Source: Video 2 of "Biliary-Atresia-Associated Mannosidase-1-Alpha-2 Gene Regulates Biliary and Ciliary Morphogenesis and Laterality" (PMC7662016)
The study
The authors look for genes linked to biliary atresia in children who needed a liver transplant, then test the candidate gene MAN1A2 (a mannosidase that trims sugars on glycoproteins) in zebrafish, mice and cultured mouse airway cells.

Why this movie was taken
Cultured mouse respiratory (tracheal) epithelium, which regrows motile cilia in suspension culture, serves as a stand-in for the embryonic node, where motile cilia help set left-right patterning. Here the cells were transfected with siRNA against Man1a2 before being placed in suspension to reciliate. The companion Video 1 shows the control culture, with scrambled siRNA. The movie is a single greyscale videomicroscopy view with no fluorescent marker described. There is no printed clock or scale bar, and the frame rate and pixel size are not given in the text available. Identification rests on the file name and supplement caption.

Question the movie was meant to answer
What do the cilia on the epithelial surface look like, and do they move, and how, after Man1a2 siRNA treatment?

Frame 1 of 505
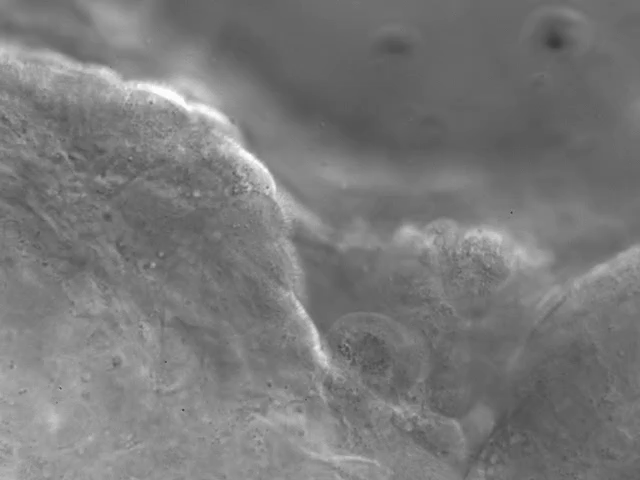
The tissue is a folded clump of mouse tracheal epithelium, regrowing its surface in suspension with its apical, cilia-bearing face turned outward to the medium. In airway epithelium generally, a multiciliated cell docks hundreds of basal bodies under its apical membrane, and each templates a 9+2 axoneme. Dynein arms slide the microtubule doublets, and neighbouring cilia coordinate their bending to drive fluid, typically at about ten or more beats per second.

Man1a2 encodes a Golgi mannosidase that trims N-glycans on proteins passing through the secretory pathway. Its knockdown before reciliation asks whether cells then build cilia, and whether those cilia beat, as a proxy for the motile cilia of the embryonic node.

At this moment the cells form large lobes with domed, granular apical surfaces, while a rounded cell or bleb sits in the cleft between lobes. The clump's margin is mostly smooth and refractile, but a short, fine fringe projects from the flank of the largest lobe, probably cilia, although microvilli could look similar in unstained tissue. Some cells therefore may have reciliated despite the siRNA. A single frame cannot show whether this fringe beats, and how much Man1a2 remains is not visible here.

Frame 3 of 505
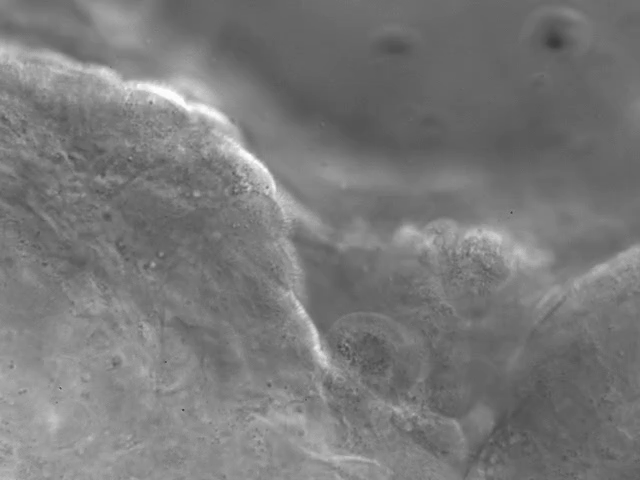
The epithelium did not visibly change over these two frames. The lobes, their granular domed apical surfaces and the rounded cell or bleb in the cleft all hold their places, and the fine fringe on the flank of the largest lobe keeps essentially the same outline, with no clear bend or sweep. The first two frames of the file are almost the same picture and fine texture is still smoothed by compression, so this interval tests motion very little.

This does not yet show that the cilia are immotile. The frame rate is unknown, and at the speeds often used for ciliary recording, two frames would cover only a small part of one beat. The fringe could therefore be immotile cilia, slowly moving cilia caught within a stroke, or microvilli, which have no dynein motors. The stable tissue around it is useful, because any later displacement of the fringe alone would point to movement by the cilia themselves and not to drift of the whole clump.

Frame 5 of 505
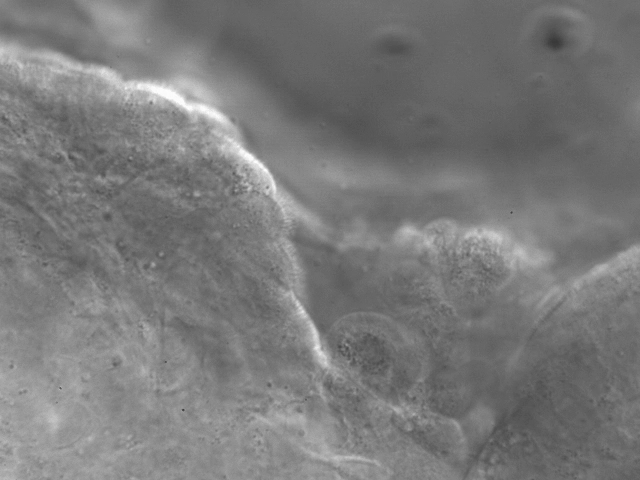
The epithelium again holds still, and its surface projections show no clear stroke: the fringe on the flank of the largest lobe keeps its outline and reach, with changes in its fine texture no larger than the flicker between neighbouring frames.

The fringe is resolved a little better here as separate, roughly parallel hairs, grouped in patches on bulging apical surfaces, with a notch between them that is probably a cell border. Discrete hairs in cell-sized patches favour multiciliated cells over a microvillar brush, though without a scale bar this remains a guess. If they are cilia, these cells have built at least some axonemes despite the siRNA.

Whether dynein is driving them remains open. Five frames could still fall within a small part of one beat, so slow or small-amplitude bending cannot be separated from immotility yet.

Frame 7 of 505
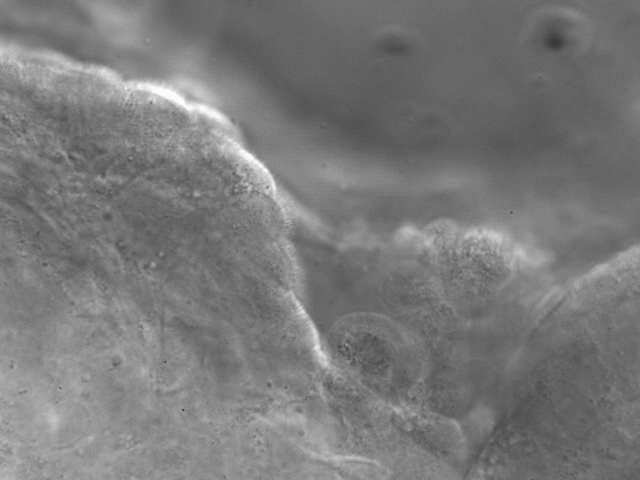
The epithelium shows no ciliary stroke over these two frames. The hairs on the flank of the largest lobe keep their outline and spacing, and the granular, rounded cells bulging from the tissue between the lobes also hold their shape, with differences no larger than frame-to-frame flicker.

The surrounding medium cannot yet say whether cilia are pumping. Beating multiciliated cells normally push fluid along the surface and carry loose particles with it, but over two frames even a freely floating speck would hardly travel, and the large out-of-focus bodies beyond the epithelium may be dirt in the optics and not particles in the fluid. The useful candidates are the tiny dark specks just outside the fringe, which are small enough to be carried if the cilia move fluid past them. For now the cells could be beating slowly, beating weakly or not at all.

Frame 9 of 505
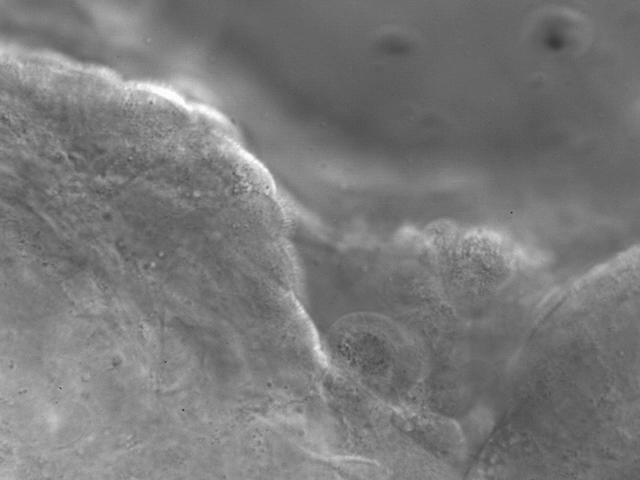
The epithelium still shows no clear ciliary stroke: the hairs on the flank of the largest lobe keep nearly the same outline and spacing, and the lobes and rounded cells hold still, with differences close to flicker.

The posture of the hairs is worth reading, but it does not decide whether dynein is bending them. The hairs stand out roughly at right angles to the domed surface and so fan out around each bulging cell, as cilia anchored by basal bodies in a curved apical membrane would. In strongly beating airway cells, neighbouring cilia often differ in phase, and a still picture catches some bent and others swept forward. Short cilia that make small or slow bends would look as straight as immotile ones, because little of one cycle would show in nine frames. The cells could therefore carry immotile cilia, slow cilia or microvilli, and nothing here ties any of these to loss of Man1a2.

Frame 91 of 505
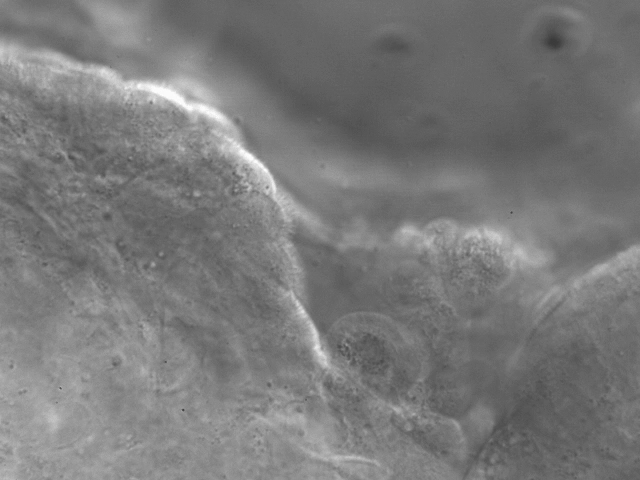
The cilia are beating, but slowly and through a small arc. Between frames 9 and 91 a hair low on the flank of the largest lobe swings along the surface and back about twice, taking roughly 43 frames per cycle, and its outer part moves through about half its length. Hairs beside the notch also switch between two leaning postures, near frame 12 and again around frames 80 to 87, resting in between. Each swing is spread over several frames, so consecutive frames show almost nothing of it.

The tissue under the hairs stays in place, so drift of the clump does not explain this. Microvilli have no dynein and would not swing out and back on their own, so these hairs are most probably motile cilia with working axonemes. The cells have therefore built cilia whose dynein still bends them, despite the siRNA. Whether the slow, restrained stroke reflects Man1a2 loss, incomplete regrowth or the recording conditions is not shown here.

Most of the clump's margin shows no such motion, so beating cells are few in this view.

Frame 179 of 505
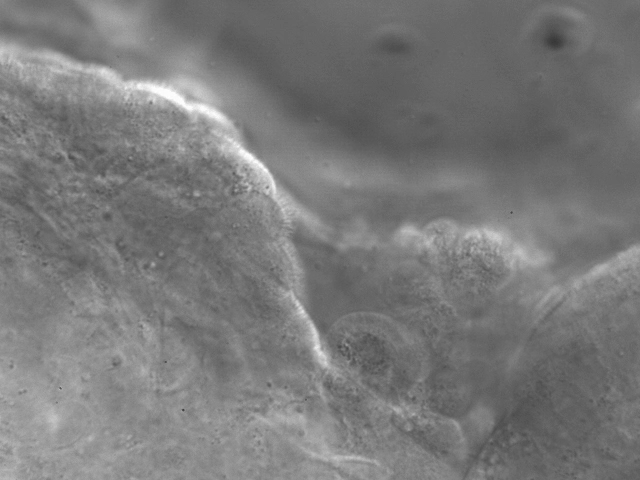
The cilia keep up their slow, small strokes. From frame 91 to 179 the hair low on the flank again completes about two cycles, and hairs beside the notch swing between postures, most clearly around frames 135 to 165. Short stretches of fringe move out of step with one another: while some hairs near the notch lean one way, their neighbours may be returning or resting. Normal airway cells couple their cilia through the fluid into travelling waves, and no such wave crosses these patches. With few, short cilia, hydrodynamic coupling would probably be weak.

A lone hair in the low fringe on the crest of the largest lobe also rocks back and forth, while the fringe around it stands still. Motility therefore differs between neighbouring projections, as it would if only some cilia are powered, or if the still ones are microvilli.

Tiny specks in the medium wander without a shared direction, as Brownian particles do, so these strokes drive no detectable stream nearby. The small dark body beside the smooth margin also stays close to the surface throughout, only fading as it probably leaves focus.

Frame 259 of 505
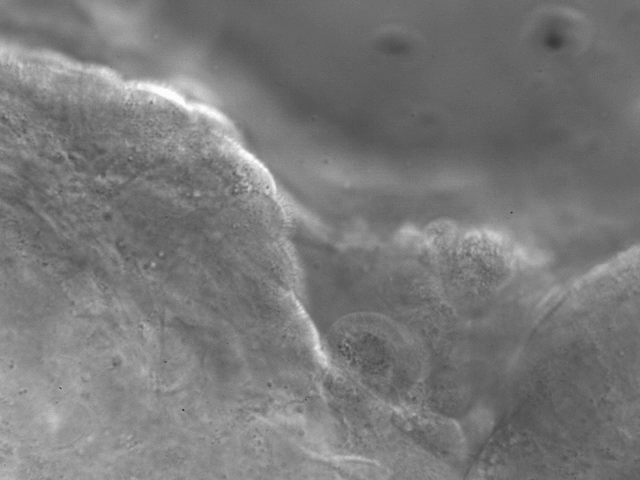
The cilia beside the notch make one of their clearest strokes in this interval. Around frames 225 to 230 a hair there leans strongly toward the notch, and by about frame 250 the group stands nearly straight out from the surface again. Low on the flank the slowly beating hair completes two more cycles. Because the hairs return to similar end positions and pause there, the motion looks like a restrained bend alternating between two postures, more than a fast effective stroke followed by a curled recovery. The limited resolution may hide some of the bend.

Length may contribute. The hairs reach only about a quarter of the width of the domed cell that bears them, and a short axoneme has less length over which to build a bend. Short cilia are usual in this culture system: one study using the same approach measured about 2.6 µm in untreated-gene controls [PMC7464104], against about 10 µm for cilia isolated from mouse trachea [PMC11312401]. Shortness alone therefore cannot be assigned to Man1a2 loss.

The specks nearby still wander without net transport.

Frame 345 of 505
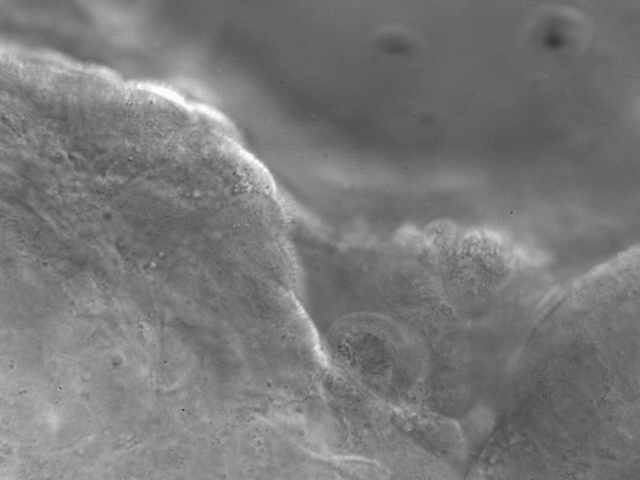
The cilia go on beating slowly, with no sign of stopping or speeding up. Between frames 259 and 345 the hair low on the flank makes about two more cycles, including a wide excursion near frame 313, and hairs beside the notch change posture near frames 290 and 310. The cells show no new blebs, swelling or loss of fringe, so the weak beat is not accompanied by visible deterioration. This does not prove that they are healthy: in isolated mouse tracheal cilia, too little ATP lowers both beat rate and bend size [PMC11312401], and cooling also slows cilia without changing cell shape.

If Man1a2 loss is responsible, its effect on beating is probably indirect. Axonemal dyneins are assembled in the cytoplasm, outside the Golgi where this mannosidase acts, whereas ciliary membrane glycoproteins could be affected more directly. In mice, Man1a2 loss reduces ciliation of the newborn lung, and stress in the secretory pathway has been proposed as a link [PMC8343402]. The movie cannot test that route.

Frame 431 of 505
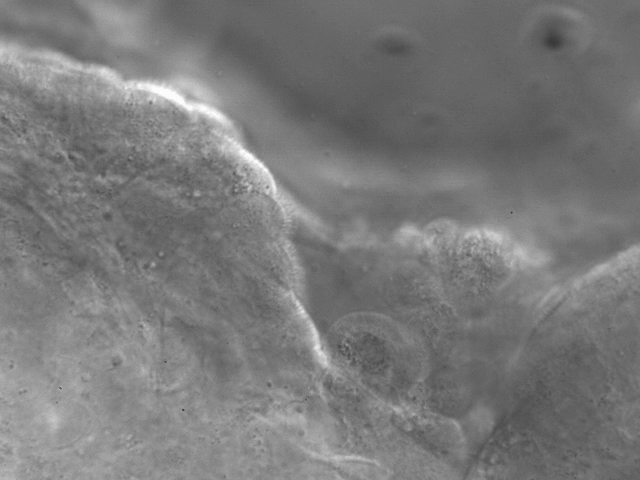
The cilia still beat slowly, and the beating stays confined to the same places: adjoining patches on the flank of the largest lobe and the lone hair on its crest. From frame 345 to 431 hairs beside the notch change their lean several times, and the hair low on the flank completes two more cycles. The crest hair takes about 69 frames per cycle, longer than the 43 of the flank hair, so each cilium or small group keeps its own rhythm and no common pacemaker or travelling wave sets it.

The rounded, granular cells between the lobes give a second place to look. Motile cilia seen end-on normally make an airway cell's surface shimmer as their tips sweep past, but the coarse dots on these cells hold their pattern. If they are secretory granules or short surface projections, these cells say nothing about beating; if they are cilia tips, those cilia are still.

The specks in the nearby medium again only wander. A few slow, uncoordinated cilia would be expected to move little fluid, which fits this picture.

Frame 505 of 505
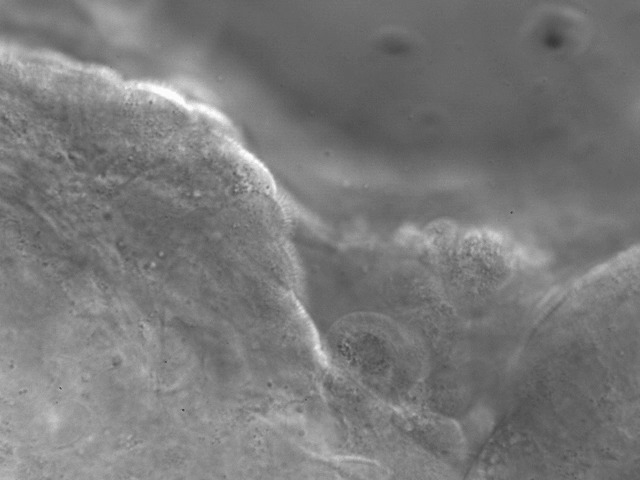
The epithelium ends the movie with a few cilia still beating slowly through small arcs. Between frames 431 and 505 the hair low on the flank completes nearly two more cycles, the crest hair one, and hairs beside the notch again lean and straighten. The strokes persist from beginning to end, so the slow beat is a sustained state of these cells and not a pause or a gradual arrest. The specks in the medium show no stream along the surface.

The control culture looks quite different. Its exposed lobe carries a dense, long fringe that sweeps widely, with cycles of about 20 to 30 frames. If both movies used the same frame rate, the treated cilia take roughly twice as long per beat. The simplest reading is that these siRNA-treated cells made sparse cilia that keep dynein-driven motion but beat slowly, weakly and without coordination. In the mouse node, cilia must rotate fast and in an ordered way to drive the leftward flow that sets left-right asymmetry, so weak beating as well as complete immotility could disturb it. One field of each culture and no measure of knockdown cannot prove that Man1a2 loss is the cause.

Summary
In airway epithelium generally, multiciliated cells dock basal bodies under the apical membrane and extend 9+2 axonemes, and dynein bends these to move fluid. Here, mouse tracheal cells treated with Man1a2 siRNA bear short, sparse cilia in patches on the flank of the largest lobe, with a low, mostly still fringe on its crest. No frame rate is given, so times are frame numbers.

In frames 1–9 no stroke could be judged, because so few frames cover only part of a cycle. From then to frame 505 the flank cilia beat slowly through small arcs. A hair low on the flank repeats about every 43 frames, and a lone hair on the crest about every 69. Neighbouring hairs move out of step, while the lobes, granular cells and rounded cell in the cleft hold still.

The kymograph shows a steady apical margin, but its line crosses a smooth part of the lobe and misses the beating fringe. A small body beside that margin shifted sideways off the line after about frame 90, stayed close by and faded by about frame 230. Specks in the medium wandered like Brownian particles, with no stream.

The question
The movie answers it directly. The epithelial surface carries short, fine hairs in patches, with most of the margin smooth or still. These hairs move: they swing along the surface and back, through about half their length, pausing at the end positions. Consecutive frames barely show this, because each swing is spread over several frames. Hairs that swing repeatedly while the tissue stays still are most probably motile cilia, not microvilli.

In the control movie a dense, longer fringe covers the exposed lobe, sweeps widely and repeats about every 20 to 30 frames. If frame rates match, the treated cilia beat at roughly half the control rate, and their swing covers about half the distance if magnifications also match. The treated cilia are thus sparse, slow, restrained and uncoordinated, but not immotile. A role for Man1a2 is plausible, but one field per culture without a measure of knockdown cannot establish it.

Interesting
First, beating is slow as well as small. In published reciliation cultures, knocking down outer-arm dyneins left about half the cells immotile, while cilia that moved kept a near-normal rate [PMC7464104]. Slowing in the moving cilia may therefore point away from simple loss of dynein arms. Confidence is moderate for the slowing and low for the cause. Electron microscopy of the axonemes, and adding ATP to demembranated cilia, would test it.

Second, a single hair rocks within an otherwise still fringe, and flank hairs keep different rhythms. Uneven knockdown between cells or partial regrowth would explain this, or the still projections may be microvilli. Confidence is moderate for the pattern. Staining for acetylated tubulin and Man1a2 in the filmed cells would separate these.

Third, the beating cilia drive no visible stream. Sparse, uncoordinated strokes would explain this, but the specks may lie outside the cilia's plane, and altered N-glycans might change the surface mucus or glycocalyx. Confidence is low. Tracking added beads and staining with lectins in both cultures would help.

